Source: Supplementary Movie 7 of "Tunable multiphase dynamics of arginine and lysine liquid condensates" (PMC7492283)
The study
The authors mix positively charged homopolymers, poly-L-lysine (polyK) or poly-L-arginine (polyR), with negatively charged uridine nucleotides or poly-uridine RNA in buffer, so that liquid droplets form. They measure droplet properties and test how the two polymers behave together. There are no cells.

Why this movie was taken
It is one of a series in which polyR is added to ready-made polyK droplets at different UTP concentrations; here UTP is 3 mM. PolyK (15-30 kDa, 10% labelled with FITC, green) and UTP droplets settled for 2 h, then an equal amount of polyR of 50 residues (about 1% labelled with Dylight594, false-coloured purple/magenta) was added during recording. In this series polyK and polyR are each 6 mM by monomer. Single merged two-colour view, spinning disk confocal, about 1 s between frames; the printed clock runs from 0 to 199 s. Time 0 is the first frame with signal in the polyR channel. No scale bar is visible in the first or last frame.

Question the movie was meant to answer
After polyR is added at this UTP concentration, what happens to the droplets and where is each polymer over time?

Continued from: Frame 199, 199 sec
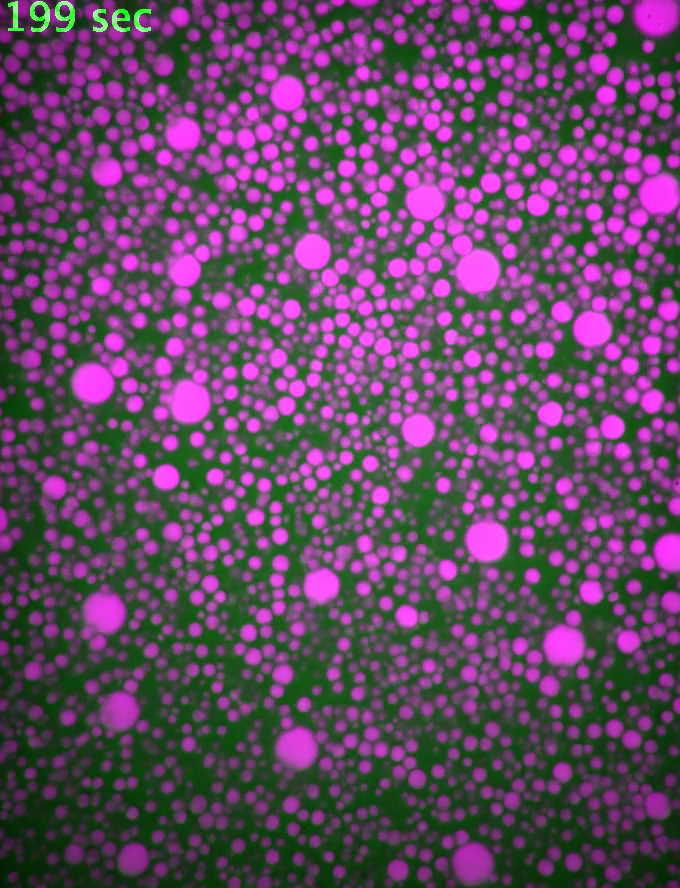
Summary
PolyK and UTP form a liquid condensed phase through many weak charge contacts, and added polyR competes with polyK for UTP. At 0 s, FITC-polyK is concentrated in smooth droplets. From 6 s, polyR-rich specks appear in the largest ones and then circulate with the polyK liquid. Neighbouring polyK droplets fuse in bursts at 6-7 s, and two more fuse at the field's corner at about 13 s, their contents blending within about 4 s. By 32 s, polyR has formed distinct rounded domains inside shrinking polyK droplets, whose pinned edges partly retract in sudden steps. FITC-polyK in the surrounding solution begins to rise at about 25 s, rises clearly by 54 s and peaks near 100 s. Shrinking hosts force their polyR domains together, and most leave a single polyR sphere. Medium-sized hosts finish first; by 88 s most are thin caps or bare spheres. The largest, at the field's corner, loses its polyK between 113 and 126 s. From about 75 s, many small polyR droplets settle from above, crowding the glass by 199 s with little fusion. UTP is not imaged, so its transfer to polyR is inferred, probably through arginine's stronger phosphate binding and stacking on uracil.

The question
At 3 mM UTP, polyR replaces polyK as the visible condensed phase. PolyR first appears inside polyK droplets (6-32 s), forms separate domains there while polyK dissolves (32-113 s), and ends in bare spheres plus many small new droplets (138-199 s). PolyK moves from droplets into solution, where FITC-polyK peaks near 100 s and then falls by about a third. Dilution and bleaching probably both contribute; intact polyK droplets in the 15 mM movie dim only about a quarter in 200 s, so bleaching alone seems too slow if imaging was alike. FITC signal inside large polyR spheres stays about 10-15% below the adjoining solution late on, so polyK is not enriched there, although out-of-focus light hides any small amount. The movie answers clearly what happens to the droplets and where most of each polymer goes. It cannot show why UTP favours polyR. Companion movies show replacement faster at 1.5 mM UTP (about 50 s) and slower at 4 mM (about 200 s); at 15 mM polyK persists, but no polyR signal appears in the field.

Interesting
1. PolyR domains fuse readily inside shrinking hosts, yet free polyR droplets mostly touch without merging (113-199 s) although the small ones move freely. Surface charge or a slowly draining film may hold them apart. The contrast is clear but the cause uncertain, and height gaps could mimic contact. Z-stacks, zeta potential and salt titration would test this.

2. PolyR sits inside polyK, then polyK thins to a lopsided cap (88 s). PolyK may have the lower surface tension against buffer, with wetting changing as UTP is depleted. I am confident of the geometry, less of the cause, since dissolution alone could expose polyR. Contact angles in z-stacks at fixed UTP would help.

3. Neighbouring polyK droplets fuse at 6-7 s, before they visibly shrink. PolyR may alter their wetting or surface charge, but mixing flow could do the same, so confidence is low. At 15 mM UTP, where no polyR signal reaches the field, no such burst of fusion is seen, which fits either cause. Adding buffer or polyK without polyR would separate these explanations.

